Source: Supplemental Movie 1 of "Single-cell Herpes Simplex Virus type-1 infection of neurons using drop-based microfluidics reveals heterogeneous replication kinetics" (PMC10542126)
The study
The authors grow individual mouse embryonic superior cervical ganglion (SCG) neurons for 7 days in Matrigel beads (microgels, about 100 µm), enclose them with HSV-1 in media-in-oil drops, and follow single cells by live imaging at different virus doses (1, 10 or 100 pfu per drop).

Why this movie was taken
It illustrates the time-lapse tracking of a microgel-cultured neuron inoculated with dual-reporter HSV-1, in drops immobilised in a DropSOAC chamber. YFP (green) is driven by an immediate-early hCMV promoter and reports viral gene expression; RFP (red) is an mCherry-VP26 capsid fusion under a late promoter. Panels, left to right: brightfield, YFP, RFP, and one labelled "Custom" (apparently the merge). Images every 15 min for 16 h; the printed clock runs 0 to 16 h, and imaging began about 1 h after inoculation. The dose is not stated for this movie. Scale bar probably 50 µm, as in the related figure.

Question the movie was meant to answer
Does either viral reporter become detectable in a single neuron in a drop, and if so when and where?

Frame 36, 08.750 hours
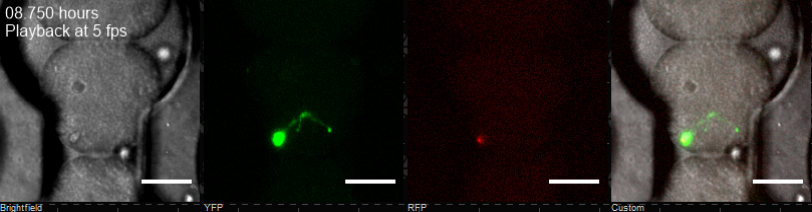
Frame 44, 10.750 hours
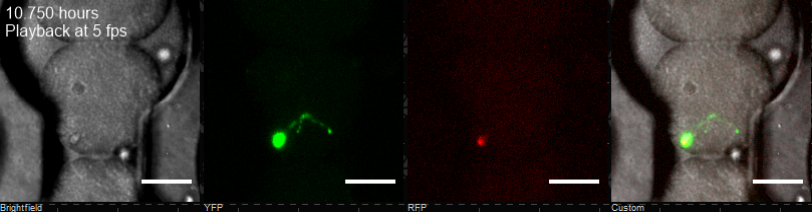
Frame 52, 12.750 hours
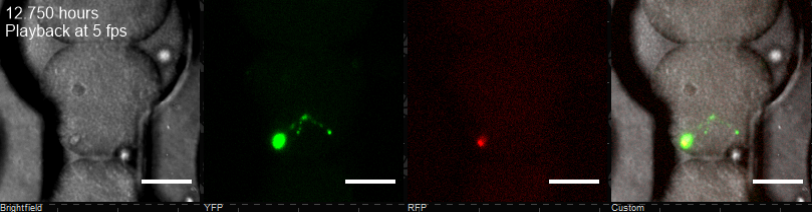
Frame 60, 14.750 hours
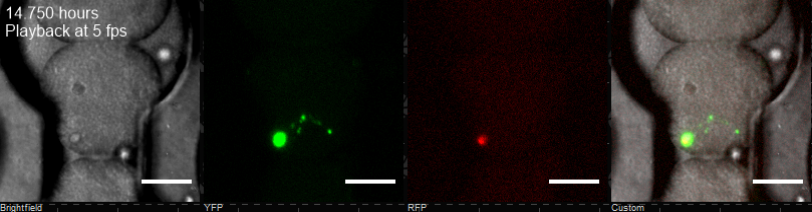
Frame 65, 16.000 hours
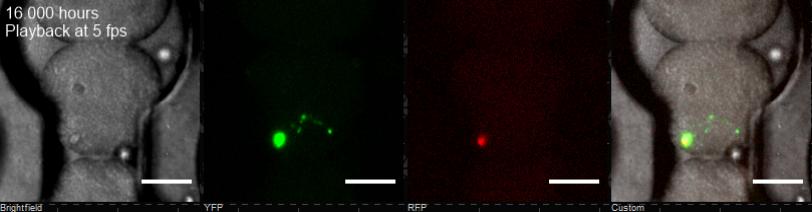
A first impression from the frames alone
Neurite beads in place while the soma stays filled with YFP, during late infection. Seen: from about 11.75 h YFP fades in the links and is kept or gained in discrete beads. The elongated branch-point patch condenses to one bead by about 13.5 h. The ends keep their places, so this is beading without whole-process retraction. Uniform bleaching would dim beads and links alike. Known: stressed or degenerating axons bead when microtubules, membrane tension or calcium control fail. Inference: the neurite reaches a damage state hours before any sign of soma lysis, so a virus-positive neuron may lose its process first. The background says nothing of neurite fate. The cause could be infection, confinement, light exposure or depletion of the drop.

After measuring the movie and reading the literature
Infected neuron's process breaks into beads
In one herpes-infected neuron (1 of 1 filmed), about 13 hours into imaging, the thin glowing process changes over one to two hours from a nearly continuous line into fixed beads while the cell body stays in one piece; whether the virus causes this was not tested.

First, the limit: this is one neuron in one movie. No mock-infected neuron, second movie, z-stack or calcium or microtubule marker exists here, so the cause cannot be tested.

What is seen is sound. The neuron fills its soma and one branched process with early-reporter YFP, and later makes capsid-linked RFP in the soma. Its process then breaks into beads in place. All four measured stretches become more uneven: the variation of signal along them rises from 0.19-0.26 to 0.42-0.49. The midpoints fall at 12.4-13.1 h on the clock. The change takes about an hour in three stretches and 2.3 h in the stretch near the soma, a little later than the first reader's 11.75 h. Links drop to 35-48% of their brightness while beads gain 15-33% in three stretches; the proximal bead dims. The terminal bead stays put, so the process does not retract.

Artefacts do poorly. Uniform dimming with added noise reaches a variation of only 0.22-0.27, against 0.34 or more in every late frame. Bead width is constant, blurring does not reverse the change, and equally bright pixels diverge. The gel background has no step.

Several measurements temper the story. Three side-branch puncta were visible by 10 h, and the dim far limb was once as uneven as 0.35 at frame 28. Total neurite signal falls about 16%, so YFP is redistributed but not fully conserved. The soma is saturated, rounds mildly and loses area at the end; it is intact, not demonstrably healthy.

The first reader's inference, that the process is damaged hours before soma lysis, is partly supported. Beading came after capsid RFP had nearly plateaued and at least three hours before any lysis. Irreversible damage and viral cause are inferences. A calcein-stained neuron in Fig. 4A already has bead-like spots, and drop or light stress remains a serious rival.

The source paper does not report it in the text read. It scores peak YFP in a 30 µm circle, and Fig. 5B stops at 9 hpi, before the switch. The nearest opened paper reports initial neurite fragmentation at 24 hpi in HSV-1-infected human neurons; rabies virus gives focal neurite swellings with cell bodies apparently unaffected. What is left as new is the 15-minute time course in one isolated neuron against its own viral reporters: a modest new case of a known kind. Mock-infected YFP neurons in identical drops would decide the cause.

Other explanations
1) Drop or imaging stress (depletion, osmotic shift, repeated light) beading the neurite regardless of virus: ~30%. For: sealed drop, images every 15 min, and bead-like spots on a calcein-stained neurite after 7 days in microgel (Fig. 4A). Against: no visible change of drop or gel at onset. Vero viability of 92% after 16 h in drops is for another cell type, in suspension, without time-lapse light. Undecided without a mock neuron.
2) Existing or virus-induced varicosities (assembly and exit sites) becoming more contrasted: ~10%. For: side-branch puncta predate the step; alphaherpesviruses induce varicosities (review). Against: links lose half to two thirds of their signal in 1-2 h, long after entry; capsid RFP on the beads was not demonstrated.
3) Focus, drift, bleaching or display scaling: ~5%. Against: constant bead width, no gel step, uniform dimming plus noise fails, equal-brightness pixels diverge. No z-stack, so a local tilt of links cannot be wholly excluded.
4) Wave from the soma outward: not resolved. The proximal stretch is earliest (50.6 [49.4-52.1]) but is the slowest and lies in the soma halo; the other three agree within ~1.5 frames.

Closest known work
Nearest: PMC12841366 (opened at passages): HSV-1 in human LUHMES neurons, initial neurite fragmentation at 24 hpi, rounding and detachment by 48 hpi. Same: process damage before soma loss in HSV-1. Differs: population stills, later, no beading kinetics in the passages read. Left as new: the 15-min time course of beading in one isolated neuron, placed against its own early and late viral reporters.
PMC7048299 (opened at passages): lyssavirus, focal neurite swellings at 16 hpi and live granular disintegration, cell bodies apparently unaffected; SARM1-linked. Same morphology, different virus.
PMC7940845 (opened at passages): HSV-1 cortical neurons, dendrite retraction and spine loss at 8 hpi; not in-place beading.
PMC5850399 (opened at passages) and PMC3240593 (opened at passages): varicosities as virus entry, assembly and exit sites.
PMC12584624 (abstract only): HCMV, microtubule disruption and neurite retraction. PMC9043327 (abstract only): Zika, SARM1-dependent axon loss.

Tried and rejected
Uniform bleaching and noise (a check simulation fails to reach the late CV); defocus (constant bead width, blur test negative); monotonic display change (equal-brightness pixels diverge); illumination step (none); stage jump (terminal bead stable). Synchrony of all stretches was narrowed to 3 of 4, as the proximal one is earlier and slower. Full signal conservation was dropped: total neurite YFP falls ~16%. Rank-test p values dropped because successive frames are not independent. Capsid RFP on the beads: small excess over nearby points (32 vs 27, 28 vs 21, 28.5 vs 24.6), uncontrolled for gel gradient and bleed-through, no conclusion. Searches returned no direct time-lapse match for HSV-1 neurite beading.

